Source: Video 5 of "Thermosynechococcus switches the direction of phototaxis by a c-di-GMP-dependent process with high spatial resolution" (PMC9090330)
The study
The authors film single cells of the thermophilic cyanobacterium Thermosynechococcus vulcanus on glass under a heated microscope, apply coloured light from the side, and test how light colour, photoreceptor genes and type IV pili affect cell movement.

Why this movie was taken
It is part of the basic description of how wild-type cells behave when side light is switched on and off repeatedly. Cells are at 45°C, their normal growth temperature. Green LED light (peak 530 nm) comes from the right side of the image and is applied with 4-min intervals; the caption does not list the exact on and off times. There is no fluorescent marker: the greyscale image is made with dim near-infrared light (850 nm) through a 10x objective, and a filter blocks the green light from the camera. Single panel, 750 × 563 µm. The printed clock (apparently min:s) runs from -01:00 to 13:55; frames appear to be about 5 s apart.

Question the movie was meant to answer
Does cell movement change when lateral green light is switched on and off, and if so, how and how soon?

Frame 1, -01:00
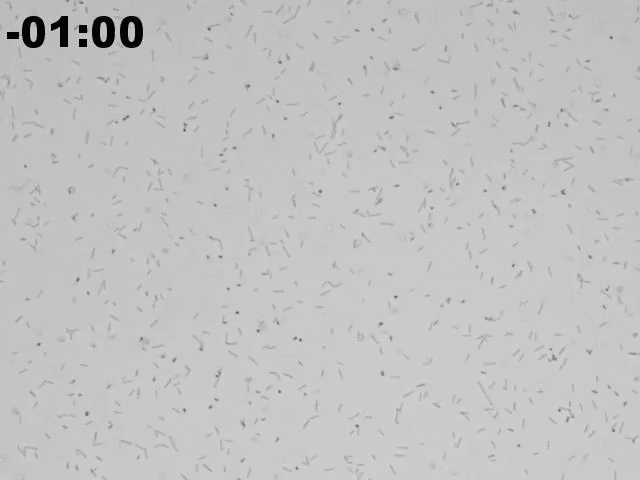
Each rod here is a single *Thermosynechococcus* cell, a photosynthetic bacterium that has no flagella and crawls over glass with type IV pili. In other bacteria, and in cyanobacteria such as *Synechocystis*, these filaments extend, stick to the surface and are pulled back in by ATP-driven motors, dragging the cell along. A rod with pili at its poles must therefore coordinate two ends to make net progress. Cyanobacteria also carry bilin-binding photoreceptors that sense light colour and direction and can signal to the pilus machinery, in some cases through second messengers such as cyclic di-GMP. The experiment tests whether side-on green light gives these cells a direction to follow, and how quickly they gain or lose it. The 850 nm imaging light probably drives little photosynthesis or signalling.

The negative clock suggests the cells have not yet received their first green light. The population is dispersed, mostly as single rods several micrometres long, with some touching or angled pairs that may be recently divided sisters. Long axes point every way, with no shared alignment or crowding toward the lamp side. The compact dark spots are probably rods standing on one pole, seen end-on. One still frame cannot show whether the cells are already crawling.

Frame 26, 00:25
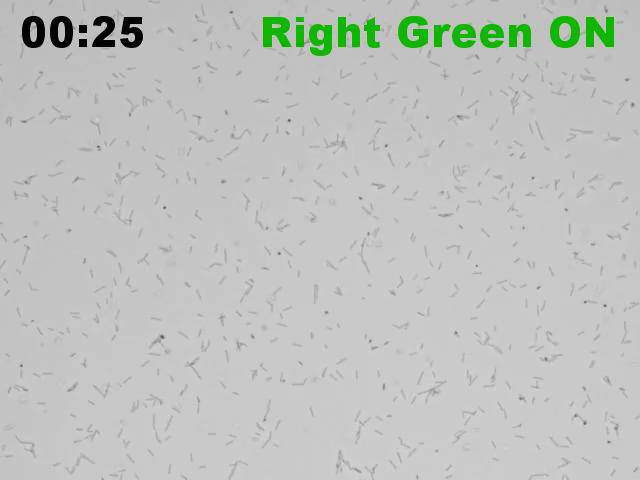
The cells were already crawling before any green light arrived. In the dark minute, rods change position, angle and neighbours between samples, with as much movement away from the lamp side as toward it. A few, such as one rank of side-by-side rods, stay put for tens of seconds. The pilus motors therefore seem active without green light, and what light might add is direction.

The lamp comes on at 00:00. Within 10 s about three quarters of the end-on dark spots have gone, from roughly 48 in the field to 12, and more cells lie flat. By 00:20 rods are also linking into bent chains and crossed groups, so large groups roughly double. If the spots are upright rods, light quickly changes how cells hold the glass and each other, probably by letting pili at both poles engage. The authors' film of cells lacking the pilus extension motor PilB shows neither change at lamp-on, so an optical effect is unlikely. Seconds is fast for gene expression, so existing photoreceptors probably act on existing pili. No lampward bias is present by 00:25.

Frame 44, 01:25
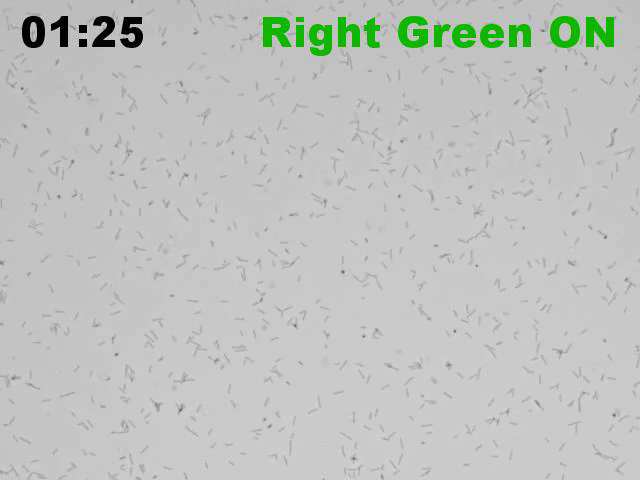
The cells begin to drift toward the lamp about 30 s after it comes on. Until 00:30 steps toward and away from the lamp balance, as they did in the dark; from then on the balance tips lampward and stays tipped through 01:25. Over 20 s, about half of the denser patches of cells shift clearly lampward and about a fifth shift away, a net drift of only 0.2–0.25 µm/s, while marks on the glass stay fixed. The bias is therefore a weak slant on vigorous crawling rather than a common march.

A delay of half a minute fits receptor signalling that first has to rearrange pilus activity within each cell, because the change in posture and the linking of rods came sooner. Most cells still lie flat, with end-on spots coming and going at well under half their dark number.

Long axes point every way, and neither side of the field fills or empties, since newcomers from outside can replace those leaving. A rod pulled by pili at both poles could also travel sideways, with no need to point at the light.

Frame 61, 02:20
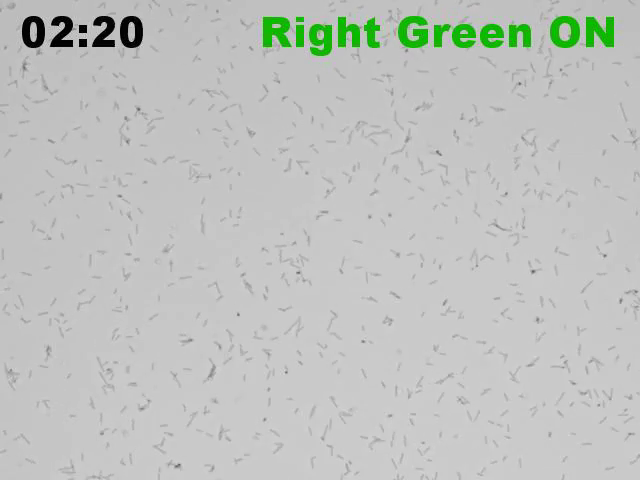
The cells' lampward drift continues and strengthens: in the 20 s to 02:20 about 60% of followed patches shift clearly toward the lamp and 13% away. One distinctive cell shows how a rod does it. An unusually long rod near the lamp-side edge advances about 65 µm in 55 s, or roughly 1 µm/s, while fixed marks on the glass barely shift. Its long axis stays steeply across the light, so it moves largely sideways. That supports the earlier suggestion that alignment with the light is unnecessary: pili at both poles probably attach and retract toward the same flank. Movement of this kind, with pili extended asymmetrically from both poles, is described for this species (PMC12288463). It requires signalling that biases pili across the cell's short axis, not simply a choice of one pole. In *Synechocystis*, cells sense light direction by focusing it like a lens (PMC4758948), but whether this rod does so is unknown.

The other cells keep rearranging without a shared orientation, and end-on spots come and go. The gradual strengthening suggests that more cells join or that each is steered more firmly; patches of cells cannot separate the two.

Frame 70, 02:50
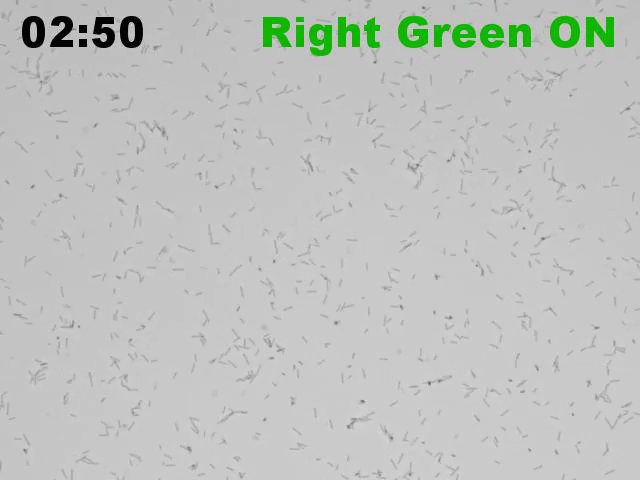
The lampward bias is now about twice as strong as it was in the first minutes of light. In the 20 s after 02:20 about three quarters of followed patches shift toward the lamp and fewer than a tenth away, a net drift near 0.5 µm/s. A loose knot of rods in the lower part of the field shifts about 45 µm toward the lamp in 30 s, roughly 1.5 µm/s. A second knot, near the side away from the lamp, moves about 30 µm the same way, while a faint mark on the glass stays still. Other small groups barely advance, so the whole sheet is not being carried by stage drift or uniform flow, and the response varies among cells.

Within the moving knots, rods change angle and spacing as they go. The bias therefore seems to survive reorientation, which would require light signalling to keep redirecting pilus activity rather than fix one leading pole. Tangled pili may hold neighbours together, but separate cells sharing a heading would look similar. Membership of the knots is not secure. Losing the bias in the dark would tie it to green light.

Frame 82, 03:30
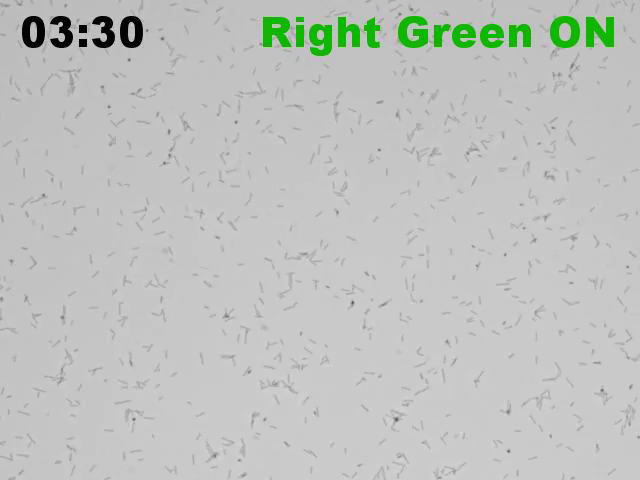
After three and a half minutes of green light the cells still show a lampward bias, with no obvious sign of adaptation. The clearest example is a different knot from those followed before, in the lower middle of the field. It moves about 45 µm toward the lamp in 40 s, roughly 1.1 µm/s, while two faint marks on the glass stay fixed. In other bacteria, type IV pili retract at around 1 µm/s, so this pace is plausible for pilus traction. Covering many cell lengths would take repeated cycles of extension, attachment and retraction.

The knot loosens and regathers on the way, so its cells are not locked together, and some may be exchanged with neighbours. Farther from the bottom edge, a chain of rods assembles by 03:05 and then advances only about 10 µm. Its members may be pulling against one another, or responding less strongly. Long axes still point every way. Only the lamp going off can show whether the bias needs continuous light.

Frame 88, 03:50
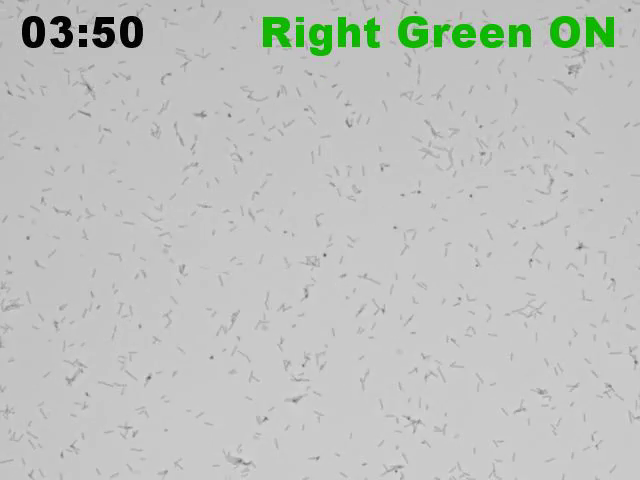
The cells are still heading for the lamp late in this green period, and the shorter sampling gives firmer evidence that the movement is continuous. One loose knot in the upper part of the field, toward the side away from the lamp, moves lampward at every five-second step, about 26 µm in 20 s or 1.3 µm/s. Its neighbour and another knot nearer the far edge each cover about 20 µm the same way, while a faint mark on the glass stays fixed. Steady progress without visible reversals suggests that several pili share the load, so that some hold or pull while others re-extend, although single pilus strokes are far below this resolution.

The first knot starts with several dark, probably end-on cells, which lie flat by 03:35 as it advances, so upright and crawling postures seem interchangeable under light. A linked row of rods nearby changes shape but makes little net headway, so the response remains uneven. Nothing indicates adaptation before the lamp goes off.

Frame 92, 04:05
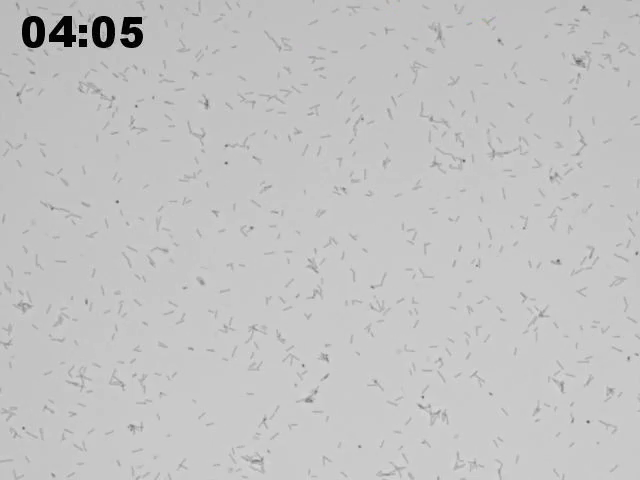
The lamp goes off between 03:55 and 04:00, and the cells keep crawling, so the pilus motors do not stop when green light is removed. The first seconds of darkness do not clearly erase the lampward bias either. A knot near the bottom edge moves about 10 µm toward the lamp in the last 10 s of the light and about 8 µm more in the first dark step, from 04:00 to 04:05. Another knot in the lower middle also keeps advancing, while a mark on the glass stays fixed.

A bacterium this small cannot coast, because water drag stops it almost instantly, so any carry-over must come from pili still pulling toward one side. The receptor signal, or the arrangement of active pili it set up, probably outlasts the light by several seconds. One dark step cannot show how long.

End-on spots remain sparse, so cells have not yet returned to their earlier dark posture, although they lost it within 15 s of lamp-on.

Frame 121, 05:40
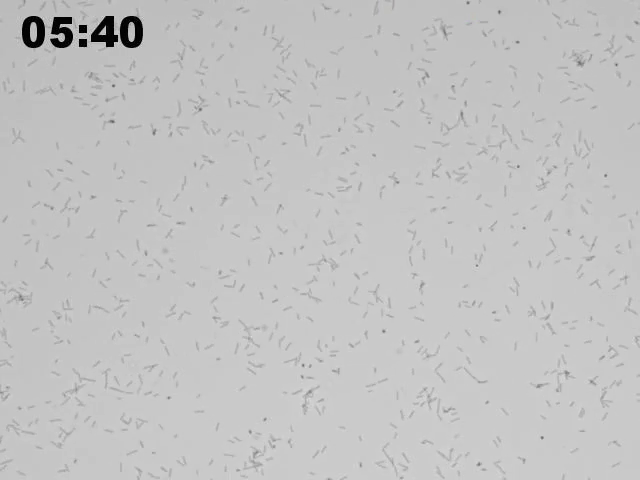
The cells have lost their lampward bias in the dark, and quickly. Movement still leaned toward the lamp up to 04:05 but is already balanced in the next five seconds, so the carry-over lasts no more than about 10 s. Over the following minute and a half, when light-phase speeds would have carried the knots 100 µm or more, those at the bottom edge, in the lower middle and toward the upper far side end within about 10 µm of where they were. Continued receptor signalling therefore seems necessary to keep pilus activity on one flank.

Many cells also nearly stop. The field is stillest from about 04:20 to 04:40, when single rods as well as groups keep their layout, then movement recovers gradually and levels off by about 05:35. Crawling in the first dark seconds was therefore brief. Weak or balanced pilus pulling could explain this lull. As movement recovers, linked rods come apart and large groups become fewer, so holding on to neighbours also seems to depend on light.

End-on spots thin out further at first, then reappear late, though modestly. If they are upright rods, the dark posture returns over a minute or more, far more slowly than light abolished it.

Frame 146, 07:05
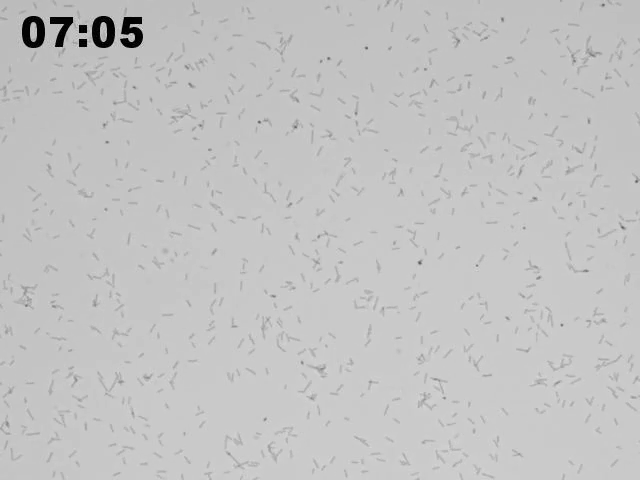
The cells are crawling actively again but without a shared direction, so recovery from the lull after lamp-off does not bring back the lampward bias. Between 05:40 and 07:05 most single rods change angle, position and neighbours from one 10–15 s sample to the next, while a mark on the glass stays fixed. At light-phase speeds the knots would have covered about 90–110 µm, yet those at the far edge, near the upper lamp-side corner and in the lower lamp-side part of the field remain within about 10 µm of where they were. Pilus retraction is probably running in the dark, with successive pulls cancelling over time.

These knots persist even as their rods rearrange, so something probably holds neighbours together, such as entangled pili or secreted polysaccharide; continual exchange of members is also possible.

End-on spots recur throughout, in fluctuating numbers. This fits rods repeatedly tipping up and lying flat, rather than settling into one dark posture.

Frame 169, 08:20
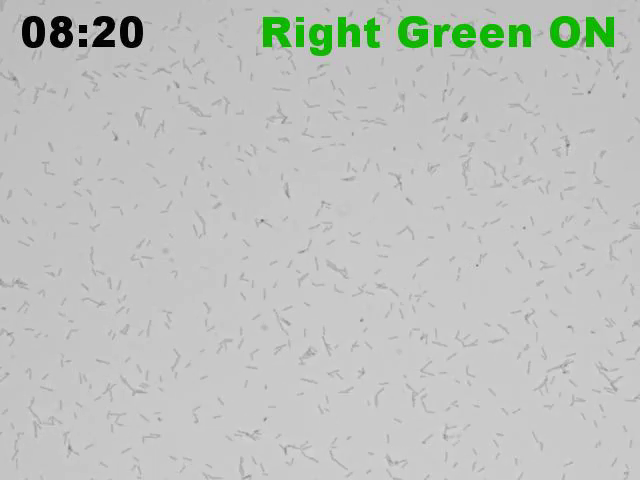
The second green period begins at 08:00, and the cells grip the glass and each other differently before they show any clear heading. In the dark up to 08:00 they rearrange at a steady, moderate pace with no bias, mostly as separate rods with end-on spots among them. About 10 s after lamp-on the whole field reshuffles abruptly between 08:10 and 08:15, while stuck spots stay in place and sharp. By 08:20 rods that lay apart have joined in bent chains, forks and stars: separate objects fall by nearly a fifth and large groups double, and only a handful of end-on spots remain. The same happened at the first lamp-on, so this is a rapid, repeatable response to light rather than a focus shift. Pili at both ends are probably reattaching, to glass and to neighbours, before they pull in a common direction. At least two remaining spots have not moved since 07:05, so they are probably stuck cells or debris.

The lampward bias is not yet clear, with only a slight lean toward the lamp from 08:05, and knots toward the upper far side stay within roughly 10 µm. Directional control therefore takes longer than the change in posture and linking.

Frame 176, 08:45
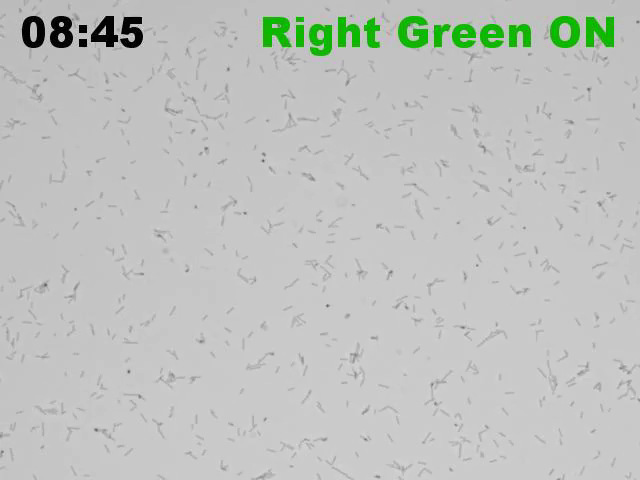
The lampward bias returns 20–30 s after the second lamp-on, so side light can repeatedly give the crawling cells a heading. From 08:20 to 08:40 nearly three quarters of followed patches shift toward the lamp and about a tenth away, so the response is at full strength at once rather than building over minutes as in the first period. A dense knot in the lower middle of the field hardly shifts before 08:25, then advances about 45–50 µm by 08:45, roughly 2 µm/s, while a stuck spot nearby stays exactly in place. Smaller groups above it gain about 10 µm in the last 10 s, but one bent group does not advance, so the response is uneven again. The delay probably reflects receptor signalling moving pilus activity toward the lamp-facing flank, using pili already present.

Rods go on joining until about 08:25, when large groups are nearly three times as common as before the lamp. End-on spots recover by 08:30–08:40 to their late-dark number, with the light still on and the stuck spot unchanged in sharpness, so flattening in this period is transient. Rods probably keep tipping up and down as pili at one pole release, and the heading can persist through those changes.

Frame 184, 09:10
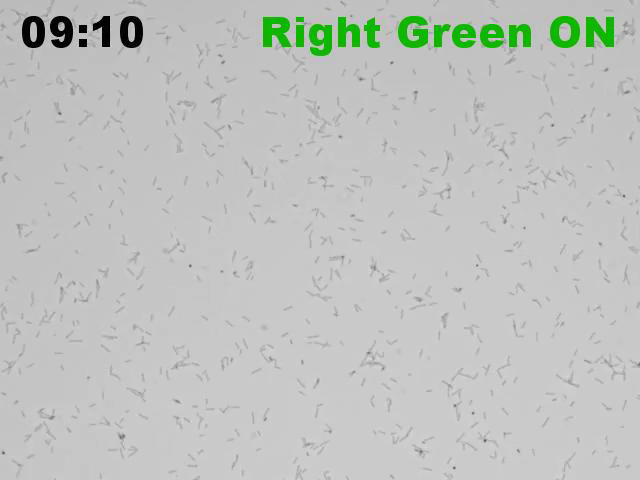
The second lampward run is now sustained, and it unfolds much like the first. The dense knot in the lower middle gains ground at every step, about 20 µm in 25 s, while a faint mark on the glass beside it does not move. A smaller cluster above it, on its lamp-facing side, covers roughly 30 µm. These speeds, about 0.8–1.3 µm/s, match the first light period and suggest that the 2 µm/s I gave at 08:45 was a brief burst or was inflated by members joining the knot.

The knot reshapes continually as it goes, so each rod is probably being steered by its own light-sensing and pili rather than carried in a rigid raft. A dark cluster nearer the centre makes no lasting headway, perhaps because its cells pull against one another.

End-on spots still come and go: one sharp spot above the knot is gone by 08:55, while a stuck spot elsewhere stays put. That supports brief tipping rather than defocus, and the heading persists through it.

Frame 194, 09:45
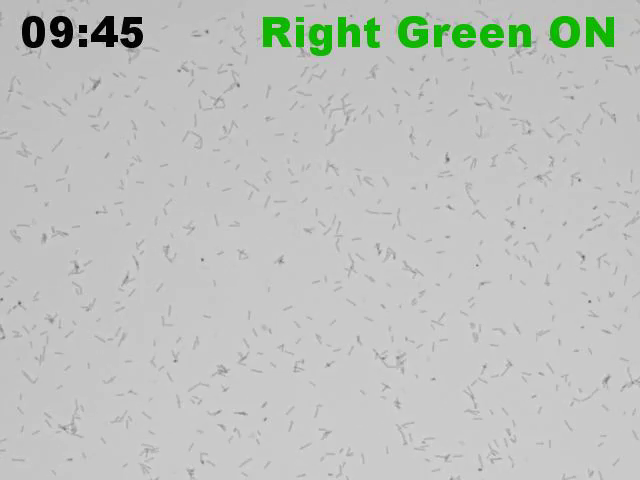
The cells keep their lampward bias a minute and a half or more into the second green period, and it is now visible in widely separated groups. A knot near the lower lamp-side edge advances roughly 40 µm in 35 s, or about 1.2 µm/s. A cluster near the bottom on the far side probably covers about 30 µm the same way. Two stuck spots and a faint mark on the glass stay fixed, so this is not drift.

The dense knot followed earlier gains only about 20–25 µm, and its rods spread out by 09:35 before regathering. A bent chain nearby makes little headway. Since all receive the same side light, the unevenness probably comes from local mechanics, such as neighbours pulling against one another or different numbers of attached pili, though differences in light sensing are possible.

Rods still lie at all angles, and dark end-on cells appear and vanish within the groups. Light therefore seems to keep biasing pilus activity despite these turns, with no clear sign of adaptation.

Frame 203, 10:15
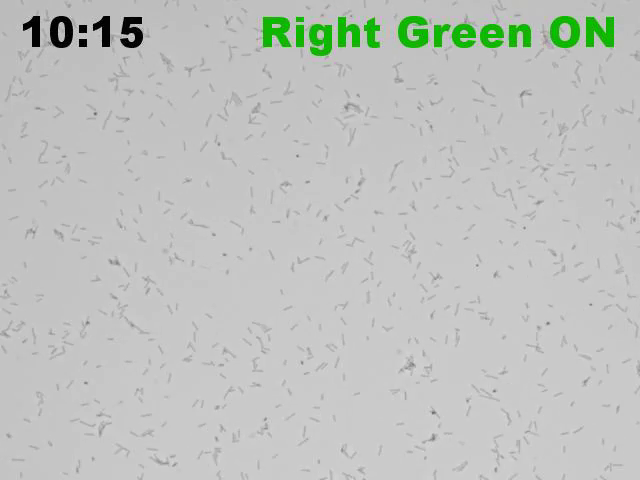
The cells keep heading for the lamp more than two minutes into the second green period, but individual groups advance in bursts and stalls. On the side away from the lamp, one knot gains about 10 µm between 09:45 and 10:00, then roughly 30 µm by 10:15. Its lower neighbour keeps different time, moving a little under 20 µm by 09:55, stalling until about 10:05, then gaining a similar distance again by 10:15. A third knot above them covers about 30 µm at a steadier pace, while a faint mark on the glass and several stuck spots stay fixed.

Because neighbouring groups change pace within seconds under the same light, fixed differences in light sensing cannot fully explain the uneven response. Changing pilus attachment and neighbours pulling against one another are more likely, though exchange of members could inflate the fastest steps. The upper knot's rods stack, fan out and turn as it travels, and scattered end-on cells still come and go. Green light therefore seems to bias the net direction of pulling without setting a constant speed, and there is still no clear adaptation.

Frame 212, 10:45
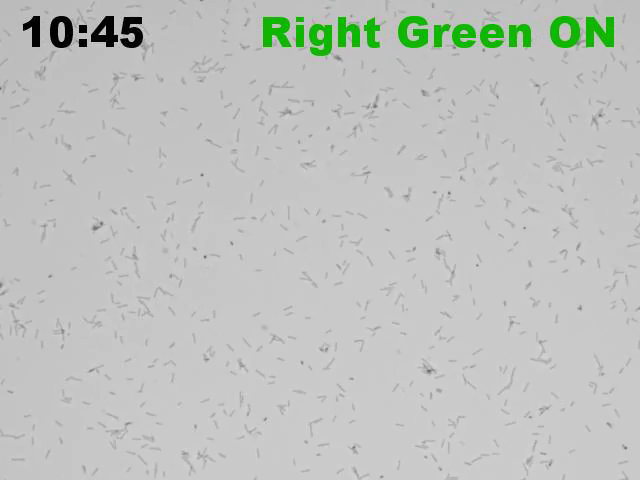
The cells keep their lampward bias nearly three minutes into the second green period, again with no sign of adaptation. The upper far-side knot gains ground at every sample, about 35 µm in 30 s or 1.2 µm/s, although its rods splay outward by 10:35 before regathering. The dense knot in the lower middle creeps only about 22 µm, while a faint mark on the glass and several stuck spots hold still. Its slower pace may reflect more neighbours pulling against one another.

Another group, nearer the far edge, probably covers about 30 µm from 10:20 to 10:45. Its cells look flat until 10:35, then several become dark and apparently end-on by 10:40, yet the group keeps advancing through 10:45. Upright cells therefore need not halt a group: flat neighbours may drag them along, or pili at the attached pole may still pull toward the lamp. Exchange of members remains possible, so this does not establish that an upright cell can steer itself.

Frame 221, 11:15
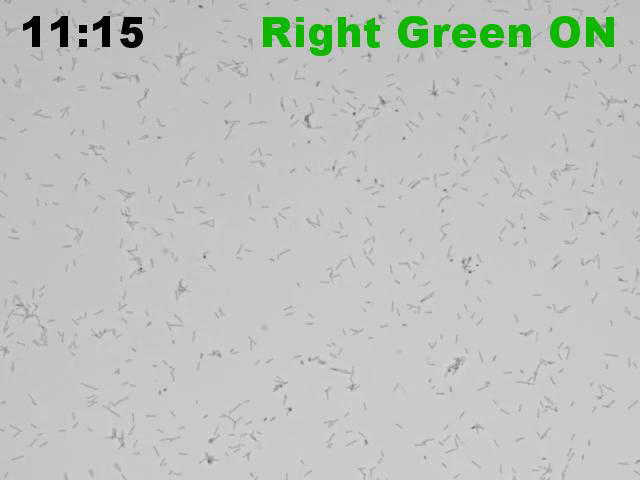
The cells keep their lampward bias more than three minutes into this green period, and a group's progress still does not track its cells' posture. The far-edge group that kept moving with end-on cells at 10:40 has those cells flat by 10:55, yet it barely advances until about 11:00, then probably gains about 30 µm by 11:15. Lying flat is therefore not enough for progress; probably the balance of pili pulling toward and away from the lamp matters more.

A star-shaped knot of crossed rods on the same side advances at every sample, about 35 µm in 30 s, while a stuck spot and a faint mark stay fixed. A linked cluster between them makes almost no headway. The dense lower-middle knot covers about 32 µm, creeping at first and then reaching roughly 1.5 µm/s after 11:00. Its earlier slow spell was therefore temporary and not a sign of adaptation, and probably reflects shifting attachments or neighbours within the knot.

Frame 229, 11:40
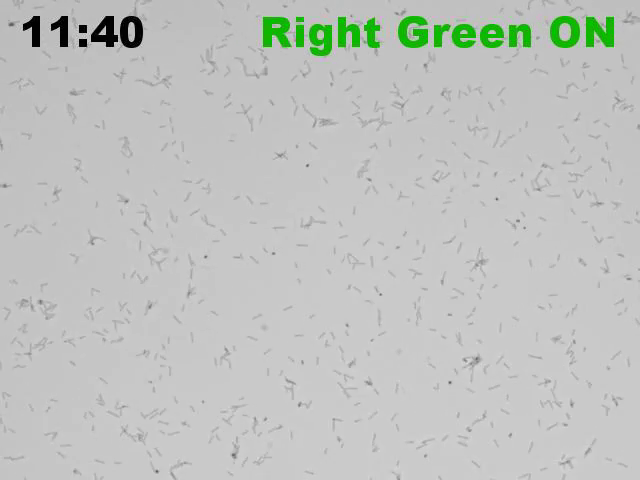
The cells still head for the lamp about three and a half minutes into this green period, and fast and slow groups again change roles. The star-shaped knot that covered 35 µm before 11:15 now probably gains only about 10 µm in 25 s as its rods string out across the light. A linked cluster just above it, probably the one that had stalled, moves about 25 µm. A stuck spot and a faint mark beside them stay fixed.

Farther toward the centre, a few loosely spaced rods gain about 24 µm by 11:30 while drawing into a compact, crossed group, which then stops advancing. Crowding may let pili catch neighbouring cells instead of glass, so that pulls cancel, but attachment could also fluctuate by chance. The dense lower-middle knot falls back to about 0.8 µm/s. Light therefore seems to keep biasing the direction of pulling, while each group's contacts probably set its momentary speed. Nothing suggests adaptation.

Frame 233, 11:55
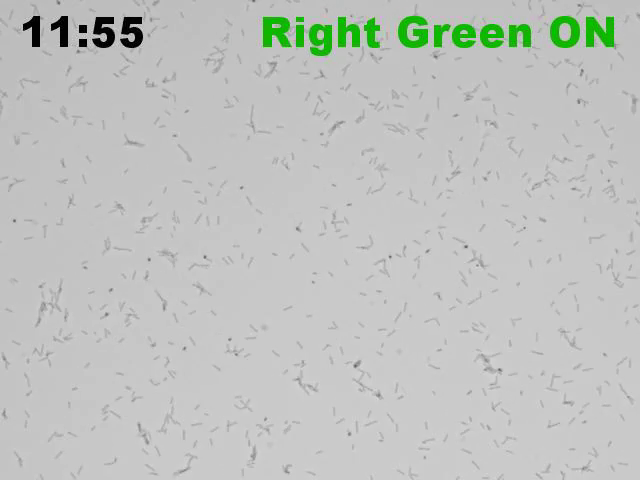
The cells keep their lampward bias to nearly the end of the second green period, so almost four minutes of continuous light still brings no clear adaptation. A loose group near the centre goes fastest, about 30 µm in 15 s or 2 µm/s, advancing at every step as its rods pass from a bent row into a crossed cluster. The dense lower-middle knot gains about 20 µm, mostly by 11:50, and two neighbours on its far side gain similar distances, while a faint mark and a stuck spot stay fixed.

A star of crossed rods above the dense knot makes no headway, even as it opens into a looser chain. Because the denser knot advances, the crowding I suggested at 11:40 cannot by itself explain stalling. A firmly attached cell may tether the star, or its pulls may oppose one another.

Some end-on spots vanish and others appear while the lamp stays on, consistent with continual tipping during directed travel.

